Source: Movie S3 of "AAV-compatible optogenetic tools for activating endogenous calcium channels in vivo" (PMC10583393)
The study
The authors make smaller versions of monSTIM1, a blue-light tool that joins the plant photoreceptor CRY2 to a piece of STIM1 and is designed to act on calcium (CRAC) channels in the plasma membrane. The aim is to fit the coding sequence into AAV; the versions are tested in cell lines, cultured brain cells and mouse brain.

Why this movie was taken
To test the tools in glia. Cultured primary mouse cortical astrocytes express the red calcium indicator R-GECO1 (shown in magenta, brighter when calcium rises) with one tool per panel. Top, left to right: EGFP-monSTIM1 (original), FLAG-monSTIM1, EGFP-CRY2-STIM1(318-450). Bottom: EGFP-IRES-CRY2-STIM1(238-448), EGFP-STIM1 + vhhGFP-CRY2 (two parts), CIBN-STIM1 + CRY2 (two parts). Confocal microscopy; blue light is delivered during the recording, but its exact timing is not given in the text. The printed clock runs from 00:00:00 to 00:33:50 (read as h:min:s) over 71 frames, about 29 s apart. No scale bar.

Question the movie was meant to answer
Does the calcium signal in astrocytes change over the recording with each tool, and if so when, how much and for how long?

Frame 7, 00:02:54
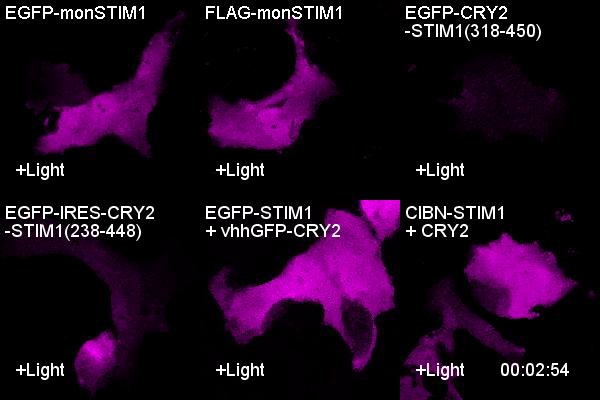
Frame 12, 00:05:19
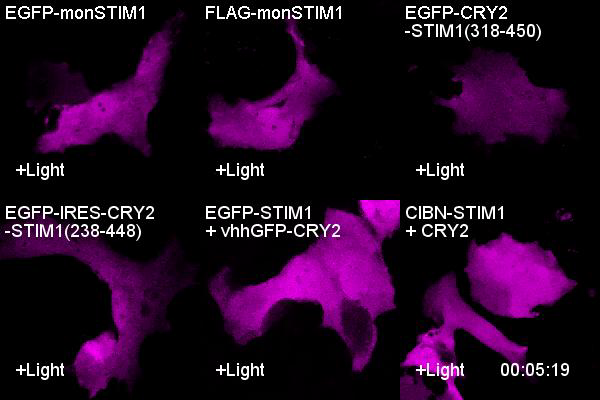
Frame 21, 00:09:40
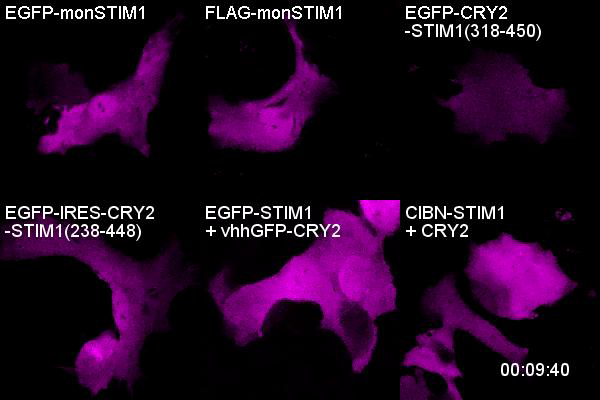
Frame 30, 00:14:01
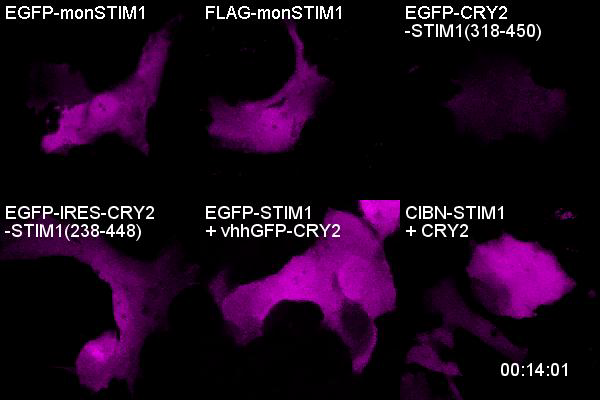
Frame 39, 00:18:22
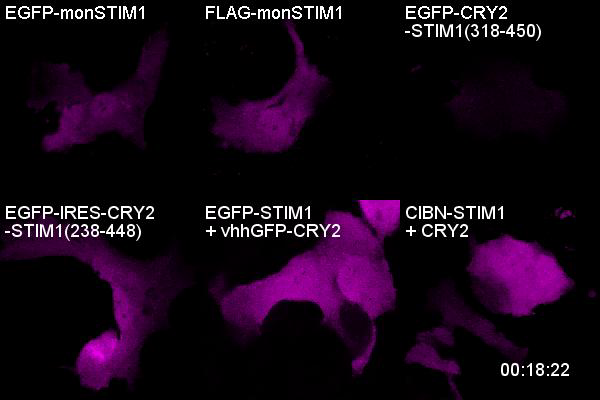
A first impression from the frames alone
Cells with the same two-part tool recover at very different rates, and early onset does not predict slow recovery. Seen: the broad and marginal cells rise in the first 29 s interval and the branched cell about half a minute later. By 14:01 the branched cell is at baseline, the marginal cell is at about a third of its rise, and the broad cell still holds about three-quarters. The marginal cell is therefore an early riser with intermediate recovery. Known: dark reversal of CRY2-CIBN is a property of the proteins and should be similar in each cell. Inference: duration is set largely by the cell, for example by the ratio of the two parts, Orai number, pump capacity or indicator saturation. Onset and offset may be controlled by different limits.

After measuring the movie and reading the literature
Cells that respond sooner usually stay lit longer
Neighbouring cells given the same light-switched calcium tool return to rest at very different times, and in 35 of 42 neighbour comparisons the cell that switched on first stayed on longer, possibly because some cells get a bigger effective dose, which was not measured.

What fails or is untested comes first. The movie contains no measure of tool amount, part ratio, Orai or absolute calcium, so no cause can be shown. A single shared decay time fits worse than separate times, and the onset-duration link is not significant in unclipped HeLa cells alone (12 of 18 pairs, p=0.19) or in the strictest subset (8 of 11, p=0.16).

Seen: astrocytes with the same two-part tool in one field recover at different times. The bright part of the broad cell is half recovered near 19 min, the corner cell near 13, and the branched and left cells near 9-10. This is well above noise and not caused by display clipping.

Two parts of the finding change. The 'broad cell' is a composite: one quadrant has a sharp border, starts late and is half recovered by 8-9 min, so it is probably another cell. And early onset does go with late recovery. The corner cell is intermediate, but outlasts every late starter. Across 32 hand-placed ROIs in 8 panels of two movies, the earlier cell recovers later in 35 of 42 pairs (p=0.0013); in the two astrocyte panels, 11 of 11; without the panel that raised the question, 27 of 34. One HeLa panel is at chance (5 of 9), and HeLa CIBN cells with equal onset have very different durations.

Falling phases are more alike than recovery times: 2.8-4.7 min in five of six zones, while half-recovery spans ten minutes. The broad cell holds a plateau and then falls about as steeply as its neighbours. A saturating response to unequal dose would produce this, and I favour it at about 55%; real differences in calcium removal are the main rival, and probably contribute. The first reader's broad idea that the cell sets duration, with saturation or part ratio among candidates, remains open. Separate control of onset and offset is not supported. Part ratio is not required, since single-component tools vary in HeLa too.

The source paper warns of heterogeneous responses in two-part systems and shows means and peak scatter in Fig. 5; Figs 3, 4, S1 and S2 add no single-cell kinetics. The nearest known result is the parent paper: more light gives faster activation and slower deactivation. What remains is a single-cell version of that rule, of modest interest. The '+Light' label runs to 07:15, whereas Fig. 5B puts light at 2-4 min, so decay is better timed from the figure. A low-affinity ratiometric indicator with both parts tagged would decide the cause.

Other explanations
1. Real cell-specific removal or off-rates (pumps, buffers, Orai inactivation). For: separate decay times fit better and the upper-left zone falls slowly. Against: fall widths vary 1.7-fold in five zones, while t50 varies 2.3-fold; onset is coupled to duration. Fall width itself relates only weakly to onset (24 of 35 pairs, p=0.07; unclipped 18 of 28, p=0.17). About 25% as main cause, and likely a contributor.
2. Separate limits for onset and offset (first reader). For: chance-level coupling in the HeLa EGFP-monSTIM1 panel and in unclipped HeLa; the astrocyte IRES body is both late (0.05 at frame 7) and slow (t50 22.6 min), though it is a different tool with no neighbour to compare. Against: 35 of 42 overall. About 12%.
3. Measurement artefact: mixed 'broad cell', corner baseline at 0 grey, bleaching, drift, HeLa clipping. Affects values and some HeLa durations; cannot explain 9 against 19 min between unclipped cells in one field. About 5%.
4. Blue-light photoactivation of R-GECO1: under 3% in R-GECO1-only HeLa in the parent paper; here about 2-fold or more. Under 3%.
Part ratio as the source of dose spread is untested; it is not required, since single-component tools in HeLa also spread (FLAG t50 13-25 min; 318-450 8.6 min to never).

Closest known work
NEAREST: PMC6954201 (opened, passages), original monSTIM1 paper: variants show 'faster activation and slower deactivation kinetics upon elevated light density'. Same: fast-on goes with slow-off as drive rises, R-GECO1 readout. Differs: light dose is varied; here the spread is between cells at one light protocol. That single-cell version is all that is left as new.
PMC4557345 (opened, passages), BACCS: single-cell response size relates to tool expression, and endogenous Orai may vary among cells. Differs: other photoreceptor; size, not duration.
PMC5482817 (opened, passages): CRY2 cluster assembly kinetics and efficiency depend on concentration. Differs: no link to single-cell calcium duration.
PMC12661439 (opened, passages): CRY2 oligomerization depends on concentration; dissociation half-life 4.29 min. Differs: no calcium.
PMC10583393 (source): anticipates heterogeneity, no single-cell kinetics.

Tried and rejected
Display clipping as cause of the CIBN plateau: rejected. Clipped HeLa cells: overall coupling survives without them, HeLa alone does not. Onset threshold 25% or 75%: 33 of 38 and 37 of 45. Zero-baseline ROIs removed: 20 of 24, p=0.008. Never-falling removed: 28 of 35, p=0.005. Time from own peak: 38 of 43. Leaving out any one panel: p 0.011 or lower (all). HeLa CIBN panel gives no comparable pair (onsets equal) although durations there differ widely (t50 18-33 min): onset cannot resolve them at 29 s sampling. Basal brightness and dF/F0 as predictors of duration: no correlation. One shared decay time: loses to separate times. Cross-tool rank correlations (-0.67, -0.73) not relied on: they mix tools and repeat cells. Extra ROIs on already counted cells, and the astrocyte IRES panel, were left out of the pair test.

